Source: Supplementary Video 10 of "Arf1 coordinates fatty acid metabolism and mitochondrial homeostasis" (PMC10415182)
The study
The authors use budding yeast and human cells to ask how Arf1 and its mutant forms affect mitochondria, lipid droplets and fatty acid use. In some yeast strains they anchor Arf1 to one organelle to test whether its location matters.

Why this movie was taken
It is one of four movies (Videos 9–12) comparing normal Arf1 and the mutant Arf1-11, each anchored to the endoplasmic reticulum (ER) through Sec66, at 23 °C and 37 °C. This one is ER-anchored normal Arf1 (fused to GFP) in yeast lacking their own ARF1, shifted to 37 °C for 30 min. The mitochondrial protein Tom70 is fused to mCherry; the grey signal in the frames appears to be this marker, with no separate GFP panel visible. Labels and arrows were added by the authors: yellow for fusion, white for fission. The methods describe yeast movies of 2 min; no frame interval, clock or scale bar is given. The first and last frames look different, so the file may join several clips; this is unsure.

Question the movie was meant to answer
How do mitochondria behave, and do they fuse or divide, when Arf1 is held at the ER at 37 °C?

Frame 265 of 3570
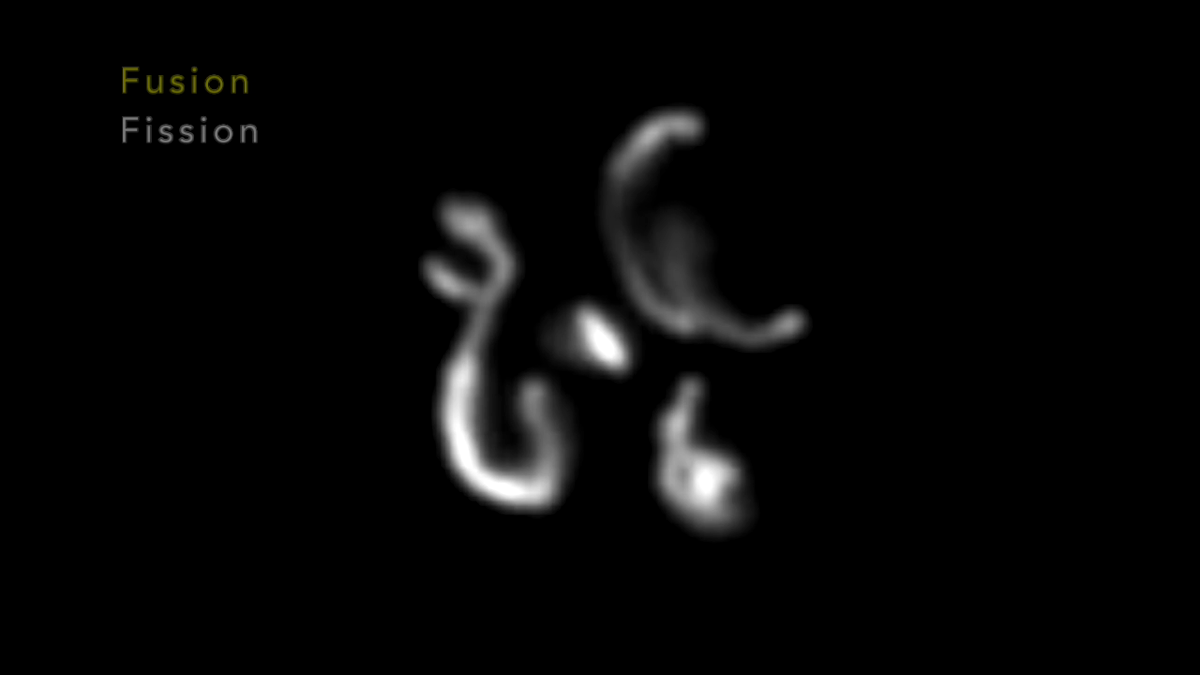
The mitochondria of budding yeast form branched tubules, mostly lying just beneath the plasma membrane, and their shape reflects a balance between joining and dividing. From other work, Fzo1 fuses outer membranes and Mgm1 inner ones, while the dynamin Dnm1, recruited through Fis1 and Mdv1, constricts and cuts tubules, often where ER crosses them. Arf1 is a GTPase best known for recruiting COPI coats at the Golgi. Here the cells lack their own ARF1 and carry a normal copy tethered to the ER through Sec66, so the experiment asks whether Arf1 held there lets mitochondria fuse and divide at 37 °C.

At this moment the mitochondria are largely tubular rather than broken into uniform fragments: Tom70, on the outer membrane, traces a long hooked tubule with a forked end and another long, arched one, whose curves probably follow the cell cortex. A short, isolated mitochondrion and a compact knot with a protruding tubule lie nearby. The fork could be a stable branch or a recent fusion, and the short piece a fission product or a tubule seen partly out of focus; one frame cannot tell. Cell borders are not visible, so these mitochondria may belong to more than one cell.

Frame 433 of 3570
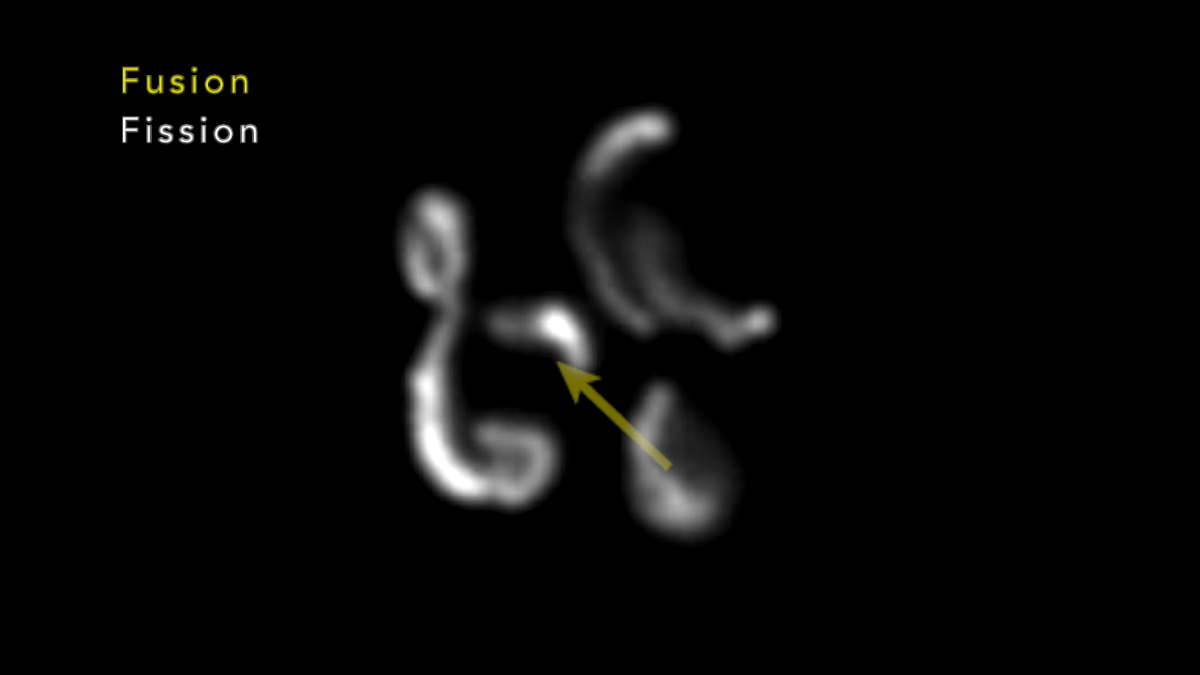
The mitochondria are bending, swinging and folding back on themselves, which brings separate outer membranes close enough for Fzo1 to tether them. The two prongs of the forked tubule draw together early and then stay joined as a small ring. This suggests their tips fused, although overlapping tips would look the same and the authors have not marked it. The far end of that tubule curls inward into a tight hook. In yeast such movement depends largely on actin.

The short mitochondrion lengthens into a bent tubule with a dimmer arm, probably because it has turned into view rather than grown. The authors' fusion arrow is appearing beside it, but I see no join there yet. The compact knot also opens into a cup-like outline.

The arched mitochondrion, which I described as one tubule, carries a second, fainter inner strand that is already there at the start and now stands clear of the outer one. Two tubules lying side by side, or one folded on itself, therefore fit better than a fission in this interval. So with Arf1 held at the ER, the network remains tubular and mobile at 37 °C.

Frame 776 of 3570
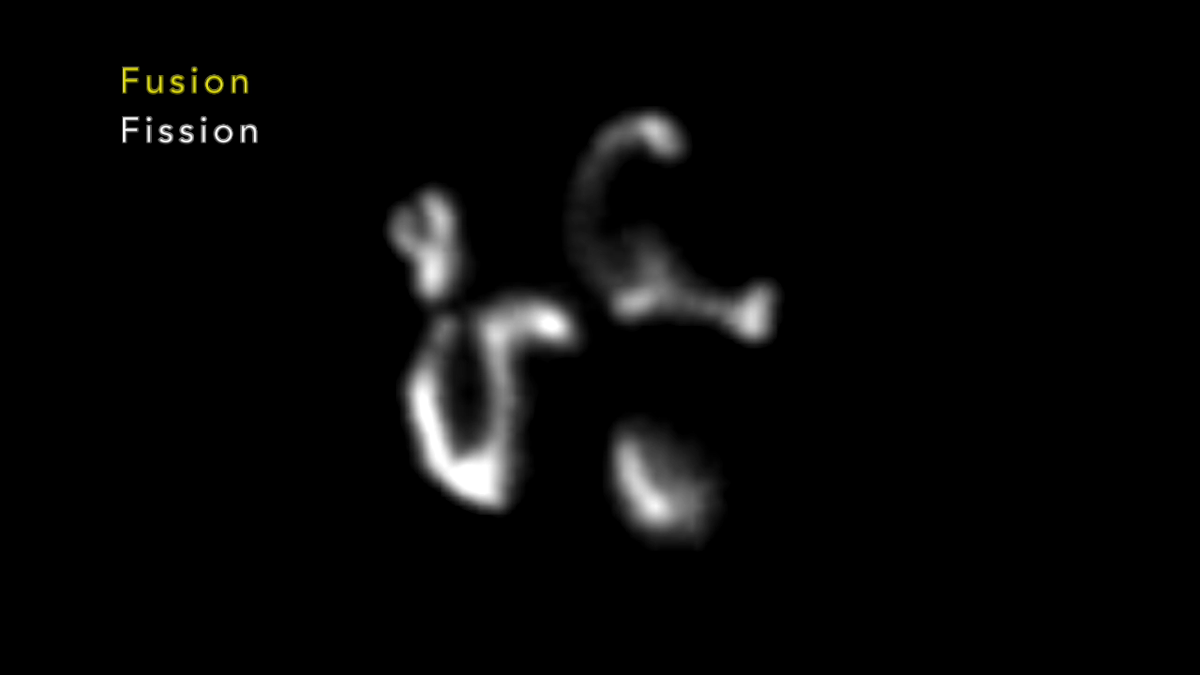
A mitochondrial fusion now takes place, probably through Fzo1 tethering and merging the outer membranes. The curled end of the long tubule straightens and reaches the short mitochondrion, where the authors' fusion arrow points. Tom70 bridges the gap by about frame 553 and does not break again. For a while the tubule's tip projects past the junction as a spur, so the contact is tip-to-side; then the short mitochondrion swings round and the pair ends as one bent tubule. Moving together argues against chance overlap, though Tom70 reports only the outer membrane, so inner-membrane fusion by Mgm1 and mixing of contents are not shown. ER-anchored Arf1 therefore permits at least this fusion at 37 °C.

Soon afterwards the same tubule parts from the ring at its other end. Its neck keeps its brightness through the first contact, then drops to about a fifth between frames 607 and 643, while the stump curls over and briefly touches the spur. Tom70 there returns only partly and ends very faint. Dnm1-driven fission would explain so abrupt a loss, but the partial return leaves a thin or defocused link possible, and the authors have not marked it.

The ring opens into two lobes, closes again and ends lobed, so its prongs probably meet without fusing, or a folded tubule is turning. The arched mitochondrion's two strands meet again.

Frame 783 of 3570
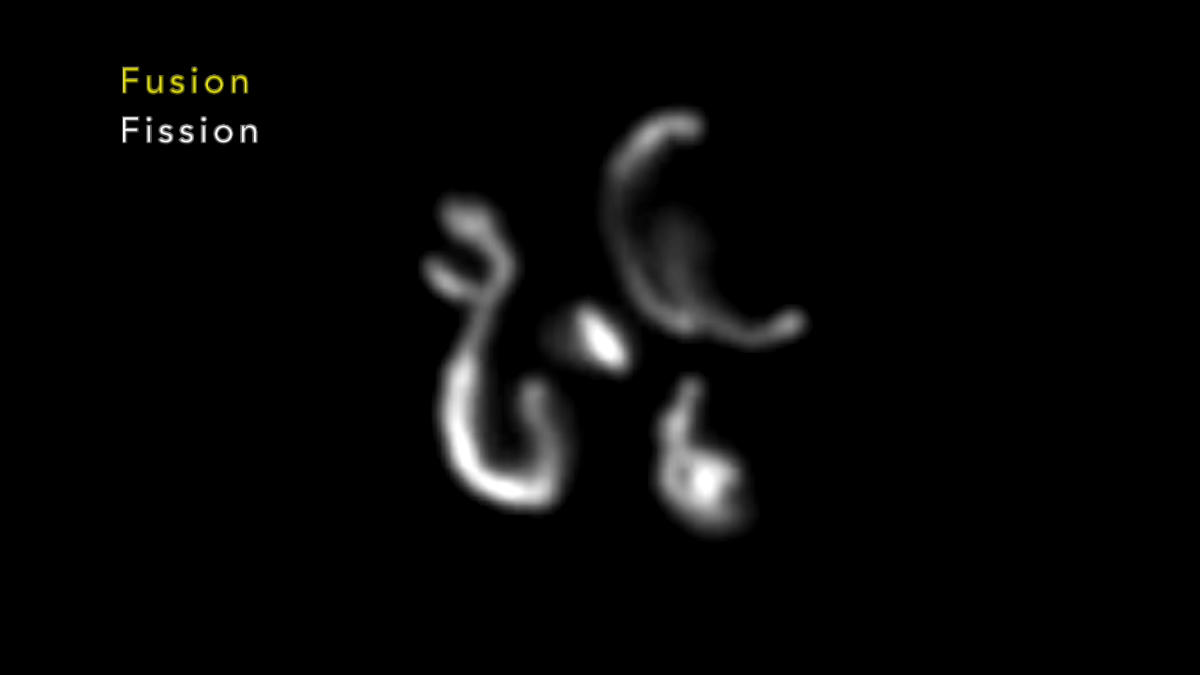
The mitochondria have not just divided or rearranged; the movie has almost certainly jumped back to the start of the same sequence. Within a couple of frames every mitochondrion changes shape at once, and together they return to the arrangement I first described: forked, hooked tubule, separate short mitochondrion, arched tubule and knot with its protrusion. Fission could separate the fused pair, but it would not restore all the others simultaneously. The apparent split should therefore not be counted as reversal of the fusion, and how long that connection lasted remains unknown.

Seeing the start again does help the comparison. The hooked tubule's free end and the short mitochondrion begin with a clear gap between them, which supports a real joining later. The neck below the fork is already thinner and dimmer than the rest of the tubule, yet continuous, so the later near-gap arose at a pre-existing narrow stretch. That fits either Dnm1-driven fission or a thin neck leaving focus.

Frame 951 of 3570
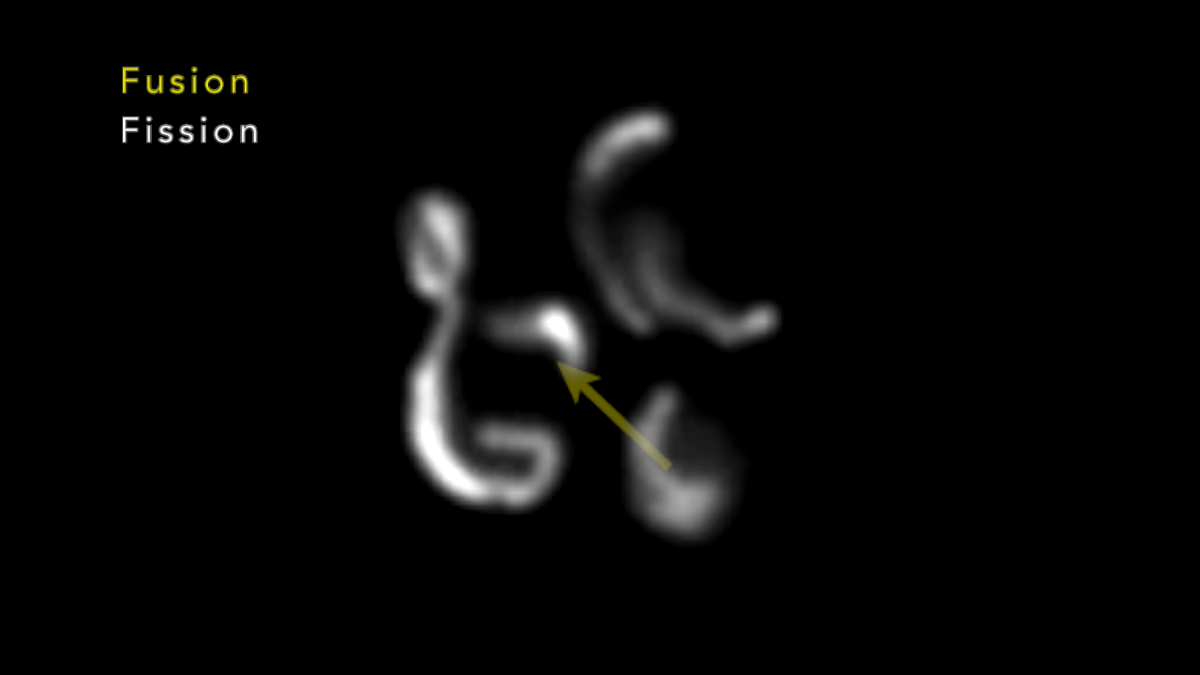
The mitochondria are repeating the stretch of movement before the marked fusion, in the same order and shapes as before. This confirms that the sequence is being replayed, so nothing here counts as a new event.

The second pass shows that the partners do not approach steadily. The hooked tubule's free end dims, then folds sharply back on itself, away from the short mitochondrion, and the two are still clearly apart as the fusion arrow reappears. Random swinging, probably actin-dependent, may therefore bring them together more than directed growth; Fzo1 can tether membranes only once they touch.

The short mitochondrion's dim arm was faintly present from the start, and its other arm lengthens and shortens, which supports tilting through focus rather than growth. In the arched pair, the outer strand now ends in its own tip, while the outward-reaching foot continues from the inner strand. Two abutting or overlapping tubules fit this best, though an unmarked fission remains possible.

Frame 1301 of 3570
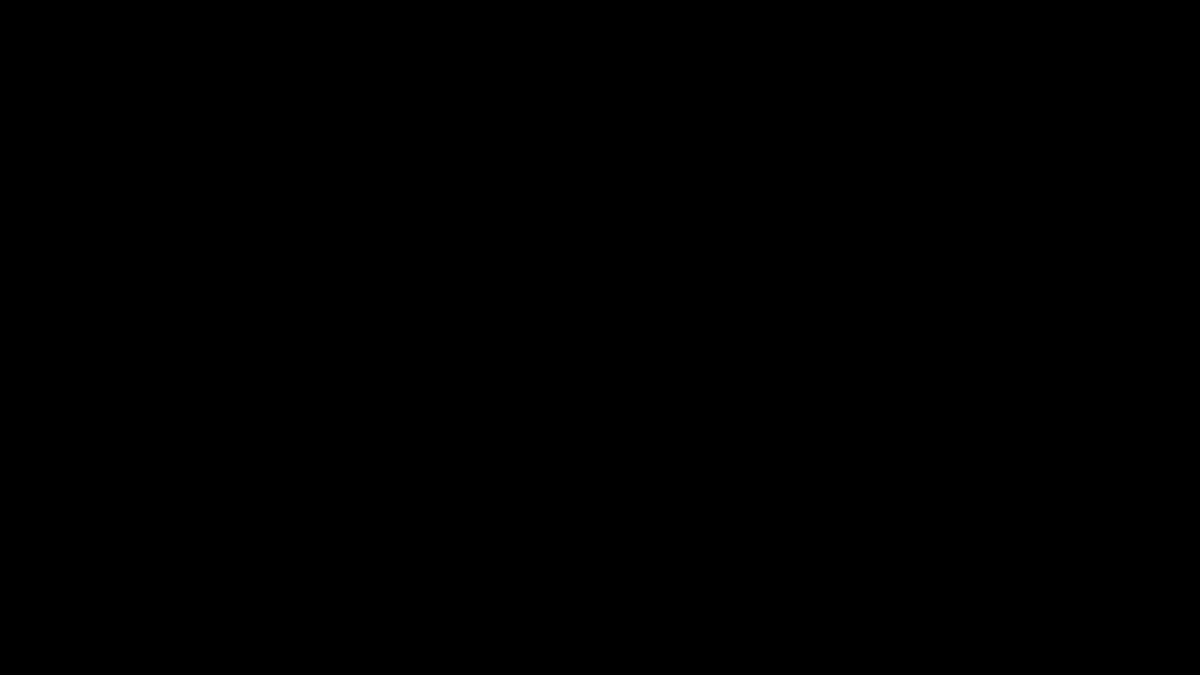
The replay brings the mitochondria through the marked fusion again, so this is a second look at the same event. The hooked tubule's free end unfolds and straightens toward the short mitochondrion, which has drawn into a compact, bright body, probably a tubule turned end-on. The tip first meets it through a thin, faint bridge, then slides to its side and projects beyond it as a spur before the connection becomes broad. First contact may therefore be Fzo1 tethering, with outer-membrane merging slightly later, though Tom70 at this resolution cannot separate the two steps.

The junction thus begins tip-to-side, but the spur is drawn in and the joined pair finishes as one bent tubule, as before. The neck below the ring parts soon after the contact broadens, which is sudden rather than a slow fade, and Tom70 there never regains its earlier level. That favours an unmarked Dnm1-type cut over a tilting neck, without proving it.

The mitochondria then disappear at once as the labels fade, which means the clip has ended, not that mitochondria lost Tom70. The connection holds until then; its later fate is unknown.

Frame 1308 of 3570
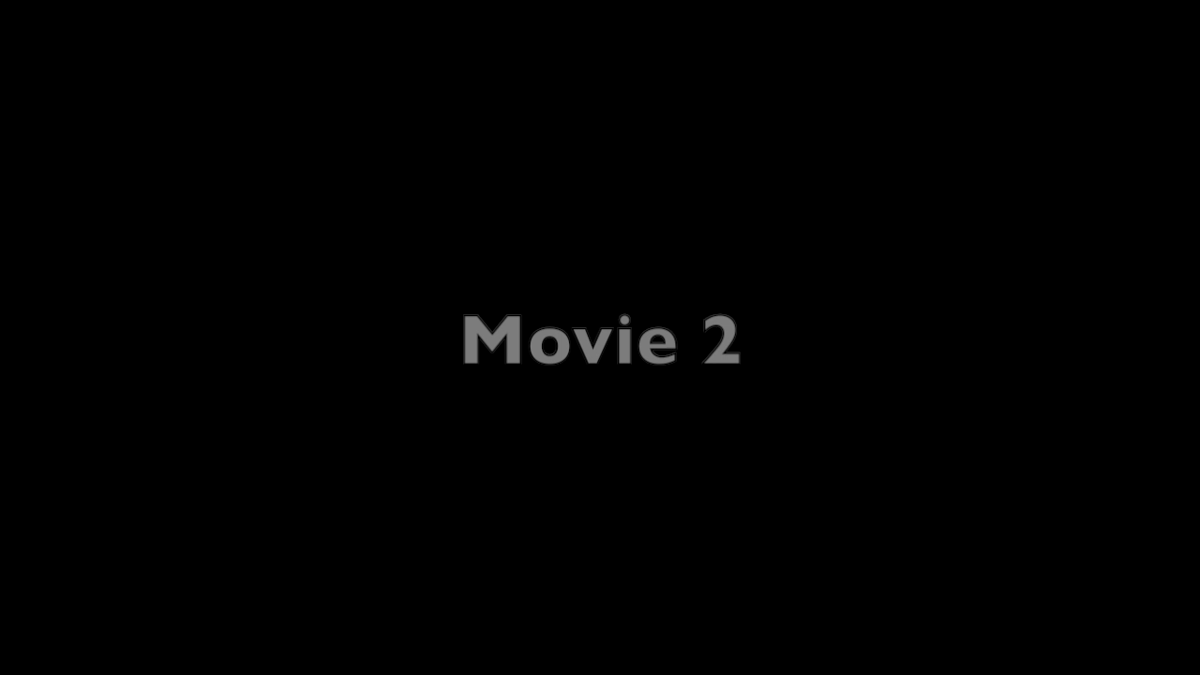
No mitochondria are in view here: the authors' title "Movie 2" follows the blank, so the file does join several clips, and the first recording is finished. The next mitochondria should be treated as a separate recording, probably of other cells of the same ER-anchored Arf1 strain at 37 °C, and their shapes cannot be read as a continuation of the fused pair.

The first clip therefore leaves one marked fusion, shown twice, and no marked fission; the fading neck below the ring remains unresolved. One fusion shows that outer membranes can still join when Arf1 is held at the ER, but says nothing about how often, or whether division keeps pace. A second clip can test whether fusion recurs and whether Dnm1-type division also occurs, although the authors probably chose clips that contain events, so counts across them would not give true rates.

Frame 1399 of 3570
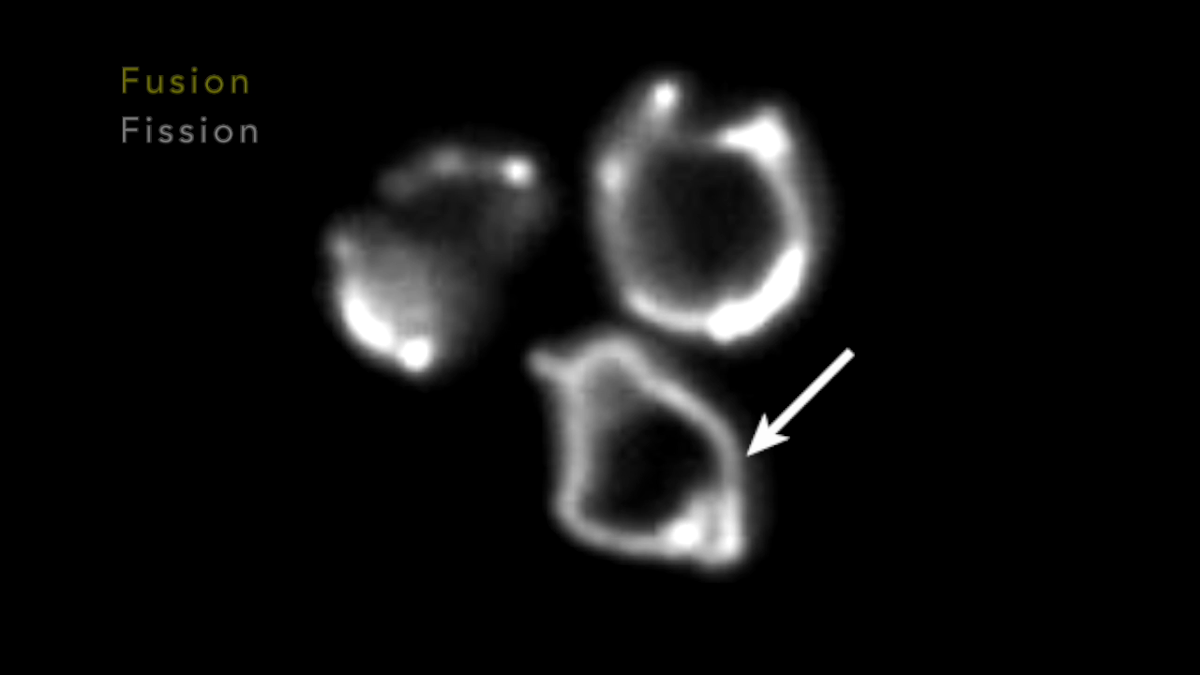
In this second recording, the mitochondria form long, continuous tubules that curve around what are probably three neighbouring cells, just beneath the cortex. Each loop encloses a space with little Tom70, probably filled by vacuole, nucleus and cytosol. One network is a closed ring with a short side spur and a thick, doubled corner, and another is a nearly complete ring with two free ends. The third shows bright patches and haze, probably because much of it lies out of focus. So tubular networks with Arf1 held at the ER are not peculiar to the first clip.

The authors' fission arrow already points at the closed ring, but Tom70 runs unbroken there, slightly dimmer than in the corner beside it. The cut has therefore not yet happened. If Dnm1 divides the ring at this one place, it should open into a strand with two new ends rather than release a separate mitochondrion, provided that the ring is truly continuous elsewhere.

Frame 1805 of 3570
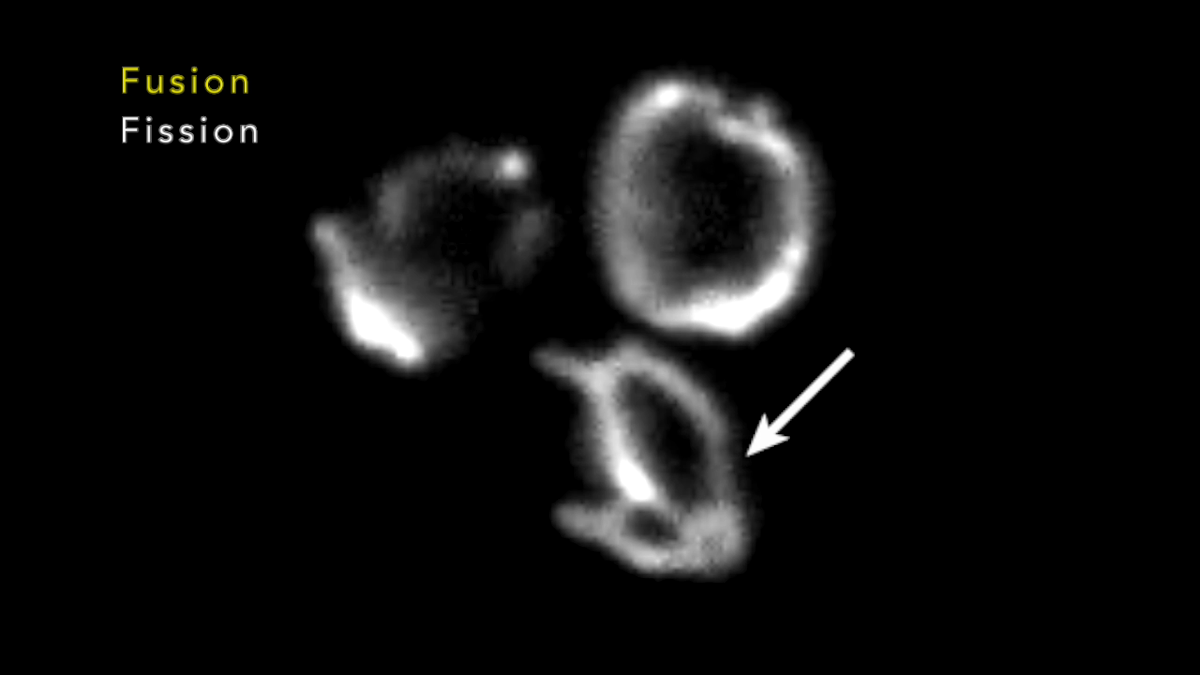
The closed ring is still continuous where the fission arrow points, but its tubule there becomes thinner and dimmer than its neighbours. Dnm1 constriction would look like this, as would tilting out of focus. General bleaching may add to it, since the whole image gets noisier.

The larger change is elsewhere and abrupt. After mostly gentle flexing, with the two arms below the spur briefly drawing together and then reopening, the ring's opposite side swings inward late in the interval. It now ends in a bright tip near the doubled corner, while the basal strand has its own free-looking end. The far bend may have been cut by an unmarked fission, or the tubule may have folded across itself. If it was cut, a second cut at the arrow could release a separate mitochondrion, unlike the simple opening I predicted.

In the neighbouring cell, the nearly complete ring's free ends approach until the gap almost closes. Overlap is as likely as Fzo1-driven fusion, and no arrow marks it.

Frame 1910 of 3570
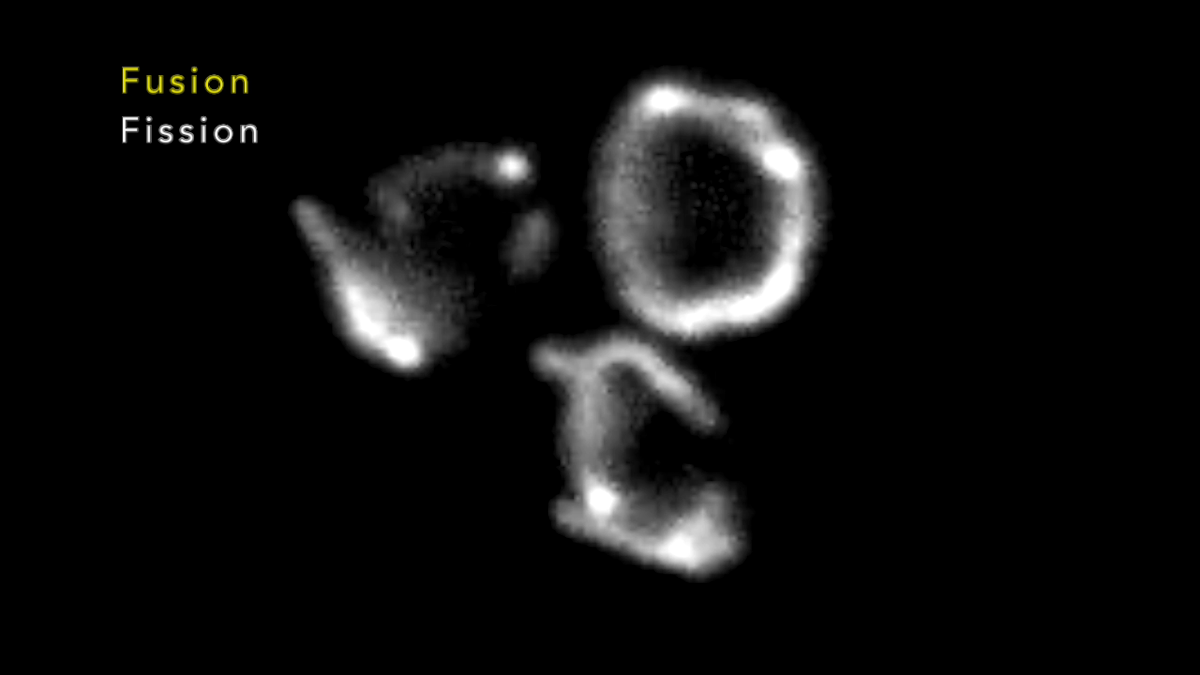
The closed ring now divides at the marked site, most likely by Dnm1-driven scission. Its outer tubule stays continuous while thinning and dimming, then breaks abruptly. The upper arm acquires a distinct tip, and the lower side becomes a faint stump at the thick corner. The gap persists to the end of the interval, and both sides remain visible with a dark space between them, which favours a real cut over a brief focus change. The earlier dimming therefore probably included constriction, though Dnm1 itself is not seen.

The opposite side swings back outward, and its bright end comes to lie against the basal strand near that strand's free end. This makes a second, unmarked cut less certain: the ring may simply have opened into a C, as I first predicted, but contact without continuity would look the same.

The neighbouring ring's notch closes into an apparently unbroken outline; fusion or overlap could explain this. ER-held Arf1 thus permits fission as well as fusion at 37 °C.

